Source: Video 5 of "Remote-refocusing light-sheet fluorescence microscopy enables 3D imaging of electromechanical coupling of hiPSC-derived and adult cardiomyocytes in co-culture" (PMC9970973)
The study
The authors place adult rat left-ventricle cardiomyocytes (adult-CM) on a layer of human induced pluripotent stem cell-derived cardiomyocytes (hiPSC-CM) and image calcium in 3D with a light-sheet microscope that refocuses remotely, without moving the sample. They ask how the two cell types interact.

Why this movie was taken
It is an example field from a co-culture about 24 h old (day 1), filmed without electrical pacing. Fields were chosen to contain an adult-CM. Both cell types are loaded with the calcium indicator Fluo-4 (brighter when calcium rises). There is one panel, labelled YX: a maximum intensity projection along z of the Fluo-4 channel only. Colour does not mark cell type or calcium; it codes height above the coverslip, from 0 µm (cyan) to 30 µm (red), as in the bar at right. Brightness carries the calcium signal. Volumes were taken at 8 per second; the printed clock runs from 0.0 to 14.6 s. Scale bar 20 µm.

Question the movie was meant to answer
Does calcium change over time in the adult-CM and in the hiPSC-CM, and how do any changes in the two compare in timing, size and shape?

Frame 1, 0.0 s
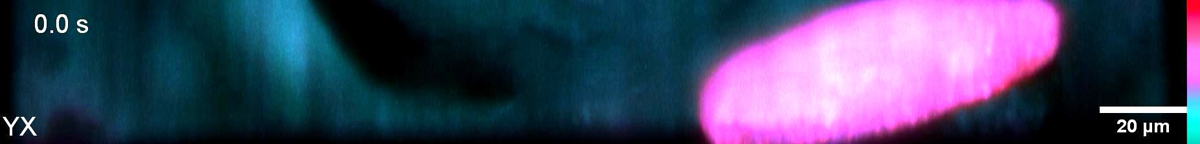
Two kinds of heart muscle cell share this dish: a rat adult-CM, about 80 µm long in view, lies above a sheet of human hiPSC-CM that hugs the coverslip, as the height code shows. In both types, an action potential normally opens L-type calcium channels, and the entering calcium triggers ryanodine receptors to release more from the sarcoplasmic reticulum. SERCA and the sodium-calcium exchanger then clear it. Adult ventricular cells, with their ordered T-tubules, usually release calcium quickly and evenly and stay quiet unless stimulated; hiPSC-CM are less organised and often fire spontaneously. Without pacing, any beat must arise within the cells, so the test is whether the adult-CM stays silent, follows the hiPSC-CM, as electrical or mechanical coupling could allow, or fires to its own rhythm.

At this moment Fluo-4 is bright through nearly the whole adult-CM and dim in the hiPSC-CM, apart from one brighter strip beside a dark area that is probably a gap in the sheet. The adult-CM could be near the peak of a transient, but its thickness, heavier dye loading or high resting calcium would look the same. Its smooth, rounded ends may reflect remodelling in culture. Only change over time will separate these.

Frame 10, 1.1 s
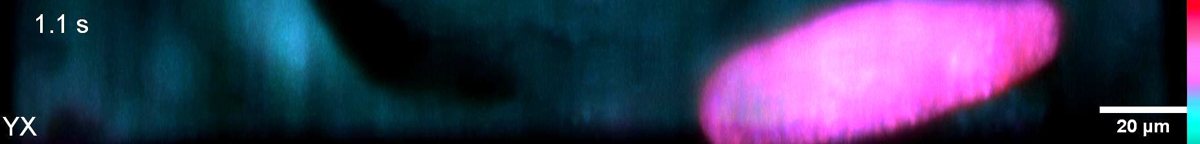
Both cell types are clearing calcium from a transient that began before the movie. In the adult-CM, Fluo-4 falls from the first volume and is already well down by 1.1 s at both ends and in the middle; the bright, height-coded display makes the middle's fall easy to miss. The opening brightness was therefore largely elevated calcium, not just thickness or dye loading. A decline that starts together along the whole cell is what removal after a near-synchronous release would give, and no wave front is seen. SERCA probably does most of this, as it accounts for around 90% of removal in rat cardiac myocytes [PMC4509554].

The hiPSC-CM are in transient too, but at a later phase. Away from the brighter strip the sheet holds near its peak until about 0.5 s and then dims, while the strip rises slightly at first and begins to fall only after about 0.8 s. The sheet thus peaks later than the adult-CM, as expected if poorly organised release sites slow its calcium rise. The two could share one trigger, but the onset was not recorded. The adult-CM outline barely moves.

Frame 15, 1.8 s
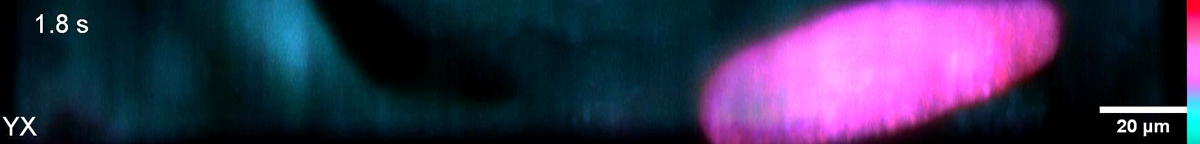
Both cell types keep lowering their cytosolic calcium. In the adult-CM, Fluo-4 slips further at both ends and in the middle, more slowly than before as it nears its low level. No region brightens again, so no new release has started.

The decline has now lasted about 1.8 s, long for a rat ventricular transient, which in healthy cells is usually over well within a second. SERCA and the sodium-calcium exchanger may be working slowly, calcium entry may have been prolonged, or calcium bound to the dye may stretch the tail.

The hiPSC-CM now dim clearly across the sheet, including the strip beside the gap, and at this stage their fall is faster than the adult-CM's. The sheet is therefore in the recovery phase of its own transient, running later than that of the adult-CM. Bleaching alone would not give an initial plateau followed by a faster fall. Two overlapping transients fit a shared beat, though one overlap could be chance. The adult-CM shows no obvious relengthening.

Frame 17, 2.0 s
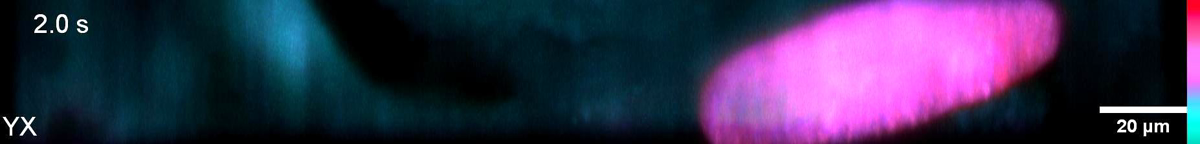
Neither cell type starts a new calcium event in these 0.2 s. The adult-CM holds nearly the same Fluo-4 pattern, with any remaining decline small. Its calcium removal is probably coming close to balancing leak and entry, so this is near the cell's resting level. Much of the remaining brightness then reflects thickness, dye loading or raised resting calcium.

The hiPSC-CM continue the smooth decline that began in the first second, including the strip beside the gap. The sheet is thus still removing calcium while the adult-CM has almost finished, which puts the sheet's recovery later than the adult-CM's. With no new onset in either cell type, this interval cannot test which of them leads.

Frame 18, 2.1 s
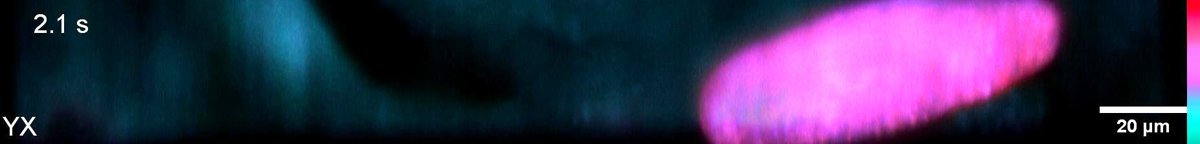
The adult-CM begins a new, partial calcium release, confined to its two ends. Within one volume (about 0.12 s) Fluo-4 rises over roughly the last 20 µm of the gap-facing end and, in the same volume, over a similar stretch of the far end. The middle does not brighten and continues its slow decline. Calcium waves in cardiac myocytes travel at roughly 100 µm/s in many estimates [PMC8706945], so one wave would cover only some 10-15 µm in this time and could not link ends about 70-80 µm apart. The two ends were therefore probably activated together, perhaps by a common membrane signal that opened ryanodine receptors only there. A normal action potential should release calcium in the middle too, so either the depolarisation was incomplete or the middle was not ready to release.

The hiPSC-CM show no rise; their calcium simply keeps falling. This small release is therefore not part of a visible sheet beat. The adult-CM has not visibly shortened.

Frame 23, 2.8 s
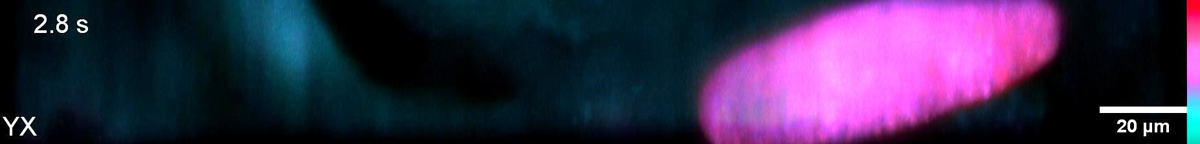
The adult-CM is already clearing the small release at its ends. Fluo-4 at both ends is highest at 2.1 s and then falls steadily, at the gap-facing end returning to its level just before the release by about 2.8 s; the middle shows no transient. A rise within one volume followed by a fall over several tenths of a second fits brief ryanodine receptor release and removal, probably mainly by SERCA, which dominates in rat. No bright front travels from either end into the middle, so the release did not become a wave.

This event differs from the opening transient, whose decline involved the whole cell and lasted far longer, so the adult-CM appears to have a full and a local form of release.

The hiPSC-CM go on dimming clearly, including the strip beside the gap, and do not react to the adult-CM event. This is the later part of the sheet's opening transient rather than light scattered from the adult-CM, since the sheet's slow fall ignores the adult-CM's rise. The adult-CM shows no sustained shortening.

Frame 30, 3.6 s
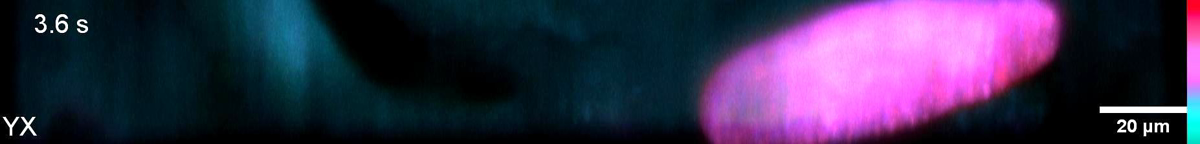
The adult-CM and the hiPSC-CM both finish one calcium decline and then start to raise calcium in the same volume, at 3.6 s. In the adult-CM, one long side of the far end and the adjoining middle brighten abruptly, while the opposite side and the gap-facing end do not. The sheet also brightens over most of the field, and more along the same long side of the field than along the other. A volume takes about 0.12 s to scan, so a release beginning mid-scan across the field's width would give this one-sided pattern in both cell types. A local wave would explain the adult-CM's patchiness but not the sheet's.

The hiPSC-CM rise even at the end of the field some 150 µm from the adult-CM, too far for diffusing calcium in one volume. Electrical spread through the sheet is the likelier explanation. Because the onsets fall within the same scan, the movie does not show which cell type fired first. The middle of the adult-CM joins in here, unlike at 2.1 s, so this is a fuller release.

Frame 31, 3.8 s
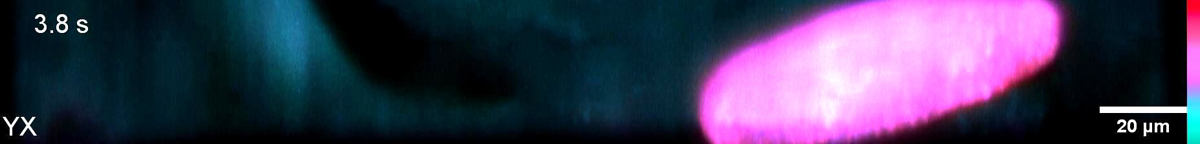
The adult-CM completes its release while the hiPSC-CM continue to raise their calcium. Within one volume Fluo-4 jumps across the gap-facing end, which was still low at 3.6 s, the opposite side of the far end brightens, and the middle rises strongly too. To cover the roughly 30 µm that had stayed dim, a single wave would need about 250 µm/s, well above the usual 100 µm/s, and no front is visible. The patchiness at 3.6 s was therefore probably a near-synchronous release caught mid-scan, as an action potential would produce.

The sheet brightens again in this volume, now evenly across the field's width, so both cell types are in the rising phase together. The adult-CM has almost reached its peak while the sheet is only part of the way up. The adult-CM's ordered T-tubules would allow such fast release, whereas hiPSC-CM without T-tubules rely on slower inward spread of calcium [PMC10060306]. The shared onset suggests coupling, without showing its direction. The adult-CM has not visibly shortened.

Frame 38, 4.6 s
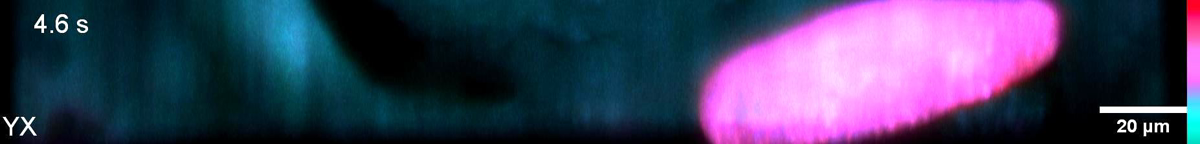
The hiPSC-CM climb to the peak of the transient they began with the adult-CM at 3.6 s. Fluo-4 rises across the whole sheet and in the strip beside the gap, reaching most of its height by about 4.3 s and flattening at 4.4-4.6 s. The climb takes about 0.7 s against one or two volumes for most of the adult-CM's rise, which fits immature cells. In hiPSC-CM without T-tubules, release spreads inward from the cell surface instead of starting everywhere at once [PMC10060306].

The adult-CM, meanwhile, peaks at about 4.0 s and then fades along its whole length, losing about a third of its rise in the middle by 4.6 s. Scattered light from it therefore cannot explain a sheet that brightens as it dims.

The two transients share an onset but not a shape, so the sheet's later peak reflects its slower rise rather than a later trigger. Either cell type could have supplied that trigger, or both could follow a beat from outside the field.

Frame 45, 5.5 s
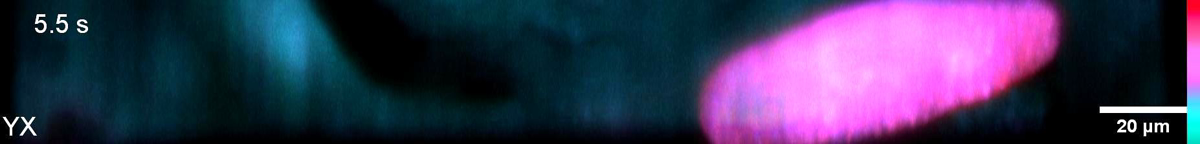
Both cell types are now clearing the calcium they raised together. In the adult-CM, Fluo-4 falls along the whole cell: the middle has lost half its rise by about 5.1 s and the ends dim as well. At the gap-facing end the fall shows first as small patches that broaden and merge by about 5.2 s. As the upper part of that end fades, signal from lower planes shows through, so the patches may reflect local thickness or hiPSC-CM below as much as uneven removal.

This whole-cell transient is far larger and longer than the end-restricted release at 2.1 s, leaving SERCA much more to remove.

The hiPSC-CM also recover, about half a second behind: most of the sheet has lost some 40% of its rise by 5.5 s, and the strip beside the gap about 20%. The sheet's calcium cycle is thus clearly slower in its rise and moderately slower in its recovery, which fits less organised release and limited SERCA capacity in immature cells.

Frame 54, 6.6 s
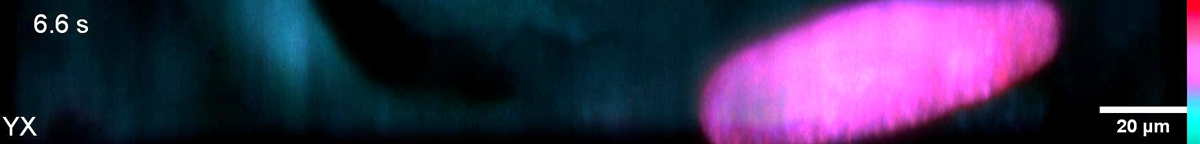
The adult-CM interrupts its calcium decline with another small release at both ends. Fluo-4 at the gap-facing end keeps fading until 5.9 s, rises within one volume at 6.0 s, and falls back by about 6.6 s. The far end rises more weakly in the same volume, and the middle shows no transient. This repeats the pattern of 2.1 s. The ends lie too far apart for one wave, so a signal reaching both, or two unusually excitable regions activated together, is more likely than a single local wave.

The event rides on the tail of the large transient and is smaller than the one at 2.1 s. Release sites still recovering, or a partly refilled sarcoplasmic reticulum, could explain that.

The hiPSC-CM continue to clear calcium smoothly and are close to their low level in much of the sheet by 6.6 s; they show no rise at 6.0 s. Small end releases in the adult-CM therefore have no visible partner in the sheet, whereas the large transient did.

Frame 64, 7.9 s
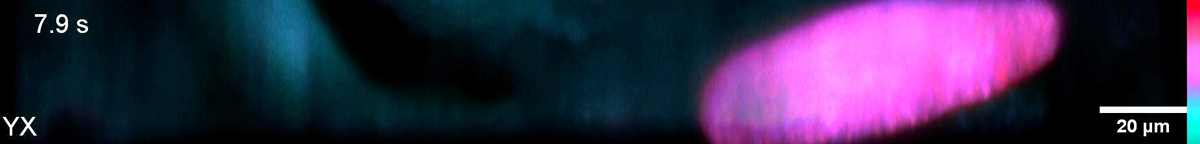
Both cell types finish their recovery and fall quiet. In the adult-CM, Fluo-4 at the gap-facing end fades until about 7.2 s and then changes no more than the flicker between volumes; the middle and far end also level off. SERCA and the sodium-calcium exchanger again nearly balance leak and entry, as before the 2.1 s event. The small 6.0 s release has set off no visible follow-on in almost 2 s.

The hiPSC-CM return close to their level before the 3.6 s beat: most of the sheet is flat from about 7.3 s, and the strip beside the gap a little later. Sheet recovery therefore takes about 3 s from its peak. That leaves the sheet rested for well under a second before this interval ends, with no second beat yet. With both cell types quiet, coupling is not tested here.

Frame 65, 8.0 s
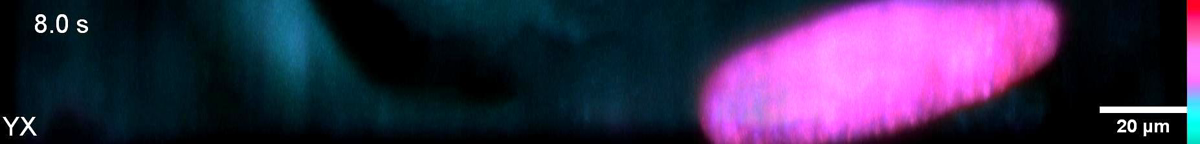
The adult-CM ends its pause with a third small release at its ends. Within one volume (about 0.12 s), Fluo-4 rises over roughly the last 20 µm of the gap-facing end and, more weakly, at the far end; the middle does not change. The rise is the largest of the three, as might be expected after a longer rest from the whole-cell transient.

This release follows the 6.0 s event by 2.0 s, and that one followed the 2.1 s event by about twice as long. The end releases may therefore keep a roughly 2 s rhythm, with one beat hidden or blocked around 4 s, when the whole cell was already full of calcium. If so, the large transient did not reset them, unlike a rhythm set by refilling of the same store.

The hiPSC-CM, including the strip beside the gap, stay at baseline with no preceding beat and no rise. The adult-CM has not visibly shortened.

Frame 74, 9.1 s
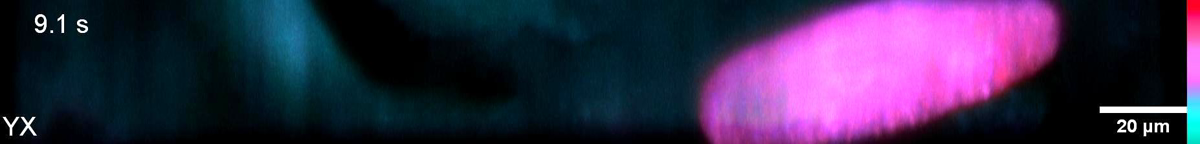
The adult-CM clears the calcium released at its ends at 8.0 s, and the hiPSC-CM do not answer. At the gap-facing end Fluo-4 falls steadily, losing about half of its rise by 8.6 s and most of it by 9.1 s; the far end returns to its earlier level, and the middle stays flat. SERCA probably does most of this removal, slowing as cytosolic calcium nears its resting level.

The hiPSC-CM, including the strip beside the gap, stay flat at baseline for the whole 1.1 s. Even the largest end release so far thus fails to trigger a sheet rise, although the sheet had recovered and should have been able to respond. Local release that never involves the middle probably does not drive an action potential out into the sheet. This does not weaken coupling during whole-cell transients such as that at 3.6 s, which began together with the sheet.

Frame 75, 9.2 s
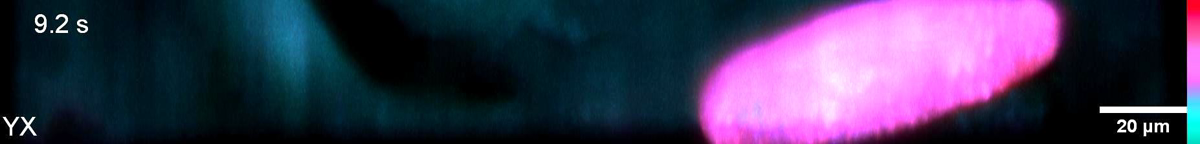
The adult-CM and the hiPSC-CM fire together again. Within one volume (about 0.12 s), Fluo-4 rises strongly along the whole adult-CM, including the middle, and the entire sheet brightens in that same volume, from the strip beside the gap to the end of the field some 150 µm from the adult-CM. A single wave would need several hundred µm/s to cross the adult-CM, so an action potential opening ryanodine receptors almost together is the better explanation. Simultaneous onset over the sheet likewise points to electrical spread.

This beat follows the previous shared one by about 5.6 s, and the end release at 8.0 s by only 1.2 s. The sarcoplasmic reticulum could supply a large whole-cell release soon after that small one, so the small events did not deplete it much. The sheet has risen only part of the way to its peak, as expected from its slower kinetics. The order of firing is hidden within one volume. The adult-CM has not visibly shortened.

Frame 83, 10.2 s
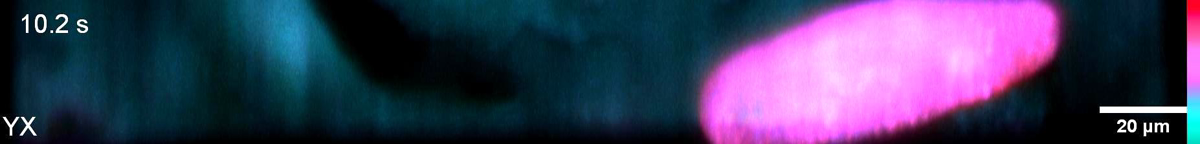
The hiPSC-CM climb to the peak of the beat they share with the adult-CM. Fluo-4 rises across the sheet from 9.2 s, reaching most of its height between about 9.7 and 10.1 s, with the strip beside the gap among the slowest. Meanwhile the adult-CM peaks at about 9.5-9.6 s, then fades in its middle and at both ends, and small dim patches return at the gap-facing end by 10.1-10.2 s.

This repeats the sequence of 3.6-4.6 s: common onset, fast adult-CM peak, slow sheet peak. Two such pairings, with the small end releases between them leaving the sheet quiet, make coincidence unlikely and support coupling during whole-cell transients. The direction remains open. Because hiPSC-CM calcium rises slowly, its later peak says nothing about which cell fired first. Human action potentials generally outlast rat ones, so current from the sheet might also prolong calcium entry in the adult-CM. The adult-CM still shows no clear shortening.

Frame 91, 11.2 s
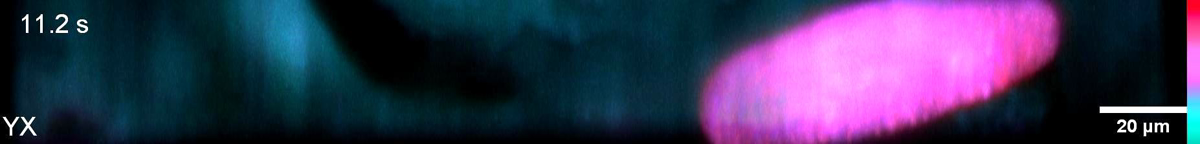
The adult-CM is clearing calcium from its second recorded shared beat, with a time course close to the first. Its middle has lost half its rise by about 10.6 s, and both ends dim steadily. At the gap-facing end the dim patches broaden in place and merge by about 10.8-10.9 s, roughly 1.6 s after release. The patches do not travel, so this is not a wave's trailing edge. Their return at the same places makes a fixed cause more likely, such as local thickness or lower planes showing through. Similar slow recoveries after both beats suggest a reproducible whole-cell transient.

The hiPSC-CM trail behind: the strip beside the gap peaks at about 10.4-10.6 s and has barely dimmed, while the end of the sheet farthest from the adult-CM has lost about a quarter of its rise by 11.2 s. Recovery thus varies between parts of the sheet, probably between cells, and in all of them is slower than in the adult-CM. No new release occurs in either cell type.

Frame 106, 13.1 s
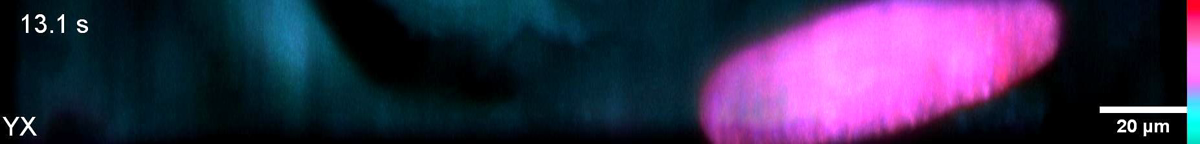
The adult-CM finishes clearing its whole-cell transient and makes one small release at its ends. Fluo-4 at the gap-facing end fades until about 11.9 s, steps up within one volume at 12.0 s, and returns to its earlier level by about 12.8 s. The far end rises in the same volume and the middle does not, as at 2.1, 6.0 and 8.0 s.

The release comes 4.0 s after the 8.0 s one, twice the 2.0 s spacing of 6.0 and 8.0 s. A beat due near 10.0 s would have fallen within the shared transient. This again fits an end rhythm of about 2 s that the large beat hides or blocks but does not reset. Its smaller size than at 8.0 s may reflect release sites still recovering from the whole-cell transient.

The hiPSC-CM recover strongly in this interval, close to baseline by 13.1 s in most of the sheet, and show no rise at 12.0 s. The small event again has no visible counterpart in the sheet.

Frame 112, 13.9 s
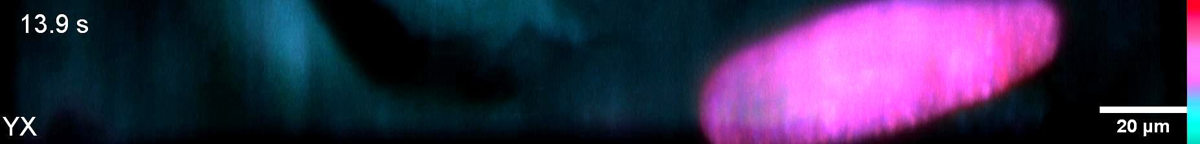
Both cell types stay quiet over these 0.8 s. In the adult-CM, Fluo-4 at the gap-facing end and in the middle stays at its low level, and the far end varies only slightly, so calcium removal by SERCA and the sodium-calcium exchanger probably again about balances leak and entry.

About 1.9 s have passed since the small end release at 12.0 s. If the end releases keep their roughly 2 s rhythm, another is due about now, and its arrival or absence is a simple test of that idea.

The hiPSC-CM, including the strip beside the gap, have returned close to baseline and hold there with no new rise. The two shared beats recorded from their start were about 5.6 s apart, so silence 4.7 s after the second is not unexpected and does not test coupling.

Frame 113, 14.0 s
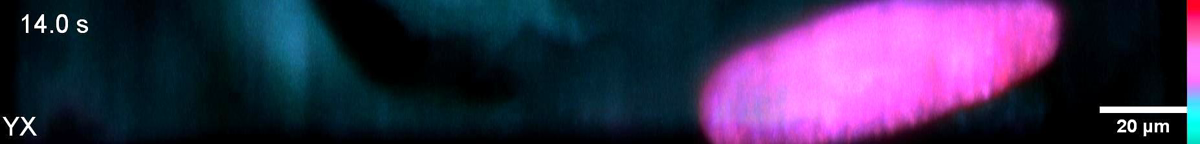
The adult-CM ends its pause with another small release at both ends. Within one volume (about 0.12 s), Fluo-4 rises over about the last 20 µm of the gap-facing end and, more weakly, at the far end; the middle does not change. With both ends starting together and no visible front, a common signal fits better than a travelling wave.

The release comes 2.0 s after that at 12.0 s, just as the 8.0 s event followed the 6.0 s one. The five small events at 2.1, 6.0, 8.0, 12.0 and 14.0 s thus all fit one rhythm of about 2 s, with the two missing beats near 4 and 10 s falling inside the shared whole-cell transients. The source of so regular a rhythm is unknown. The faint dim patches keep their places as the end brightens, again favouring a fixed cause such as thickness.

The hiPSC-CM show no rise before or with this release. The adult-CM has not visibly shortened.

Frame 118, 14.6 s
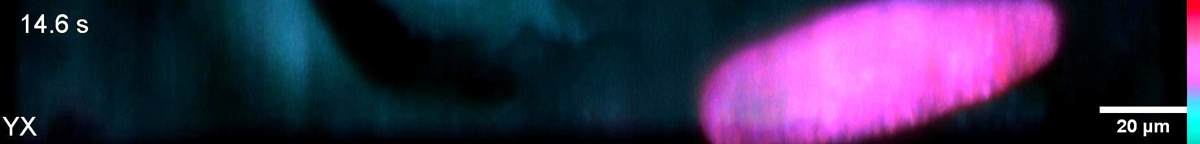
The adult-CM clears the calcium released at its ends at 14.0 s, and the hiPSC-CM do not respond. At the gap-facing end, Fluo-4 falls steadily and has lost about 60% of its rise by 14.6 s; the far end is back at its earlier level, and the middle stays flat. This resembles the earlier end releases and is probably a small release that SERCA removes within a second.

The hiPSC-CM, including the strip beside the gap, remain at baseline for 0.6 s, whereas in both recorded shared beats they rose in the same volume as the adult-CM. A small adult-CM release has again left the sheet quiet.

Over the whole movie, the adult-CM shows two kinds of event. Whole-cell transients begin together with the sheet, and small end releases, about 2 s apart, have no sheet partner. That supports coupling during whole-cell beats, but the onsets are too close to show which cell type leads. With no clear adult-CM shortening, mechanical coupling also stays untested.

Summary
In both cell types, an action potential normally opens L-type calcium channels, ryanodine receptors release stored calcium, and SERCA and the sodium-calcium exchanger clear it. Here the unpaced adult-CM and hiPSC-CM share whole-cell calcium transients. Two are seen from their start, at 3.6 and 9.2 s, and the movie opens during a third, already falling in the adult-CM and near its peak in the sheet. Between them the adult-CM makes five small releases, at 2.1, 6.0, 8.0, 12.0 and 14.0 s, limited to roughly the last 20 µm of each end. These leave its middle and the sheet unchanged. No travelling front is seen.

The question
The movie answers it largely. Calcium changes in both cell types, and each recorded sheet rise begins in the same volume as a whole-cell adult-CM rise, that is, within about 0.12 s (3.5-3.8, 9.1-9.2 s). The sheet rises out to some 150 µm from the adult-CM in that volume, which favours electrical spread over diffusing calcium. Shapes differ. Most of the adult-CM rise takes one or two volumes, peaking 0.3-0.5 s after onset and losing half its height by about 1.5 s; the sheet peaks after about 0.9-1.4 s and loses half by about 2-3.5 s, the strip beside the gap being slowest. In hiPSC-CM, missing T-tubules slow and desynchronise release [PMC10060306]. The adult-CM is much brighter, but relative to baseline the sheet's rise is not clearly smaller; display scaling and dye loading prevent firmer comparison. Coupling is supported, but not its direction.

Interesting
1. The adult-CM recovers from shared beats over about 2-3 s, slowly for a rat ventricular cell. The sheet's long human action potential may sustain calcium entry through gap junctions; slowed SERCA after a day in culture or dye buffering could do the same. High confidence in shared onset, low in mechanism. Test: faster voltage and calcium imaging with gap-junction block, and solitary adult-CM.

2. The small end releases are roughly a tenth to a fifth the size of the shared ones at the gap-facing end. They fit a rhythm of about 2 s that the shared beats hide or block, near 4 and 10 s, but do not reset. Both ends start together, so one wave cannot explain them. An incomplete depolarisation, or excitable ends driven by a periodic source outside the cell, could; a change in illumination would have reached the middle and sheet too. High confidence in the pattern, low in its cause. Test: longer recordings, voltage imaging, and a check for any periodic stimulus.

3. The adult-CM shows no clear shortening despite large transients. Other co-culture fields in this study were filmed with or without the contraction blocker NBleb: in one without it the adult-CM shifts with each transient, in one with it barely. This field resembles the treated one, but its treatment is not stated, and attachment or weakened contractile machinery could also explain it. Moderate confidence. Test: sarcomere-length imaging with the blocker washed out.

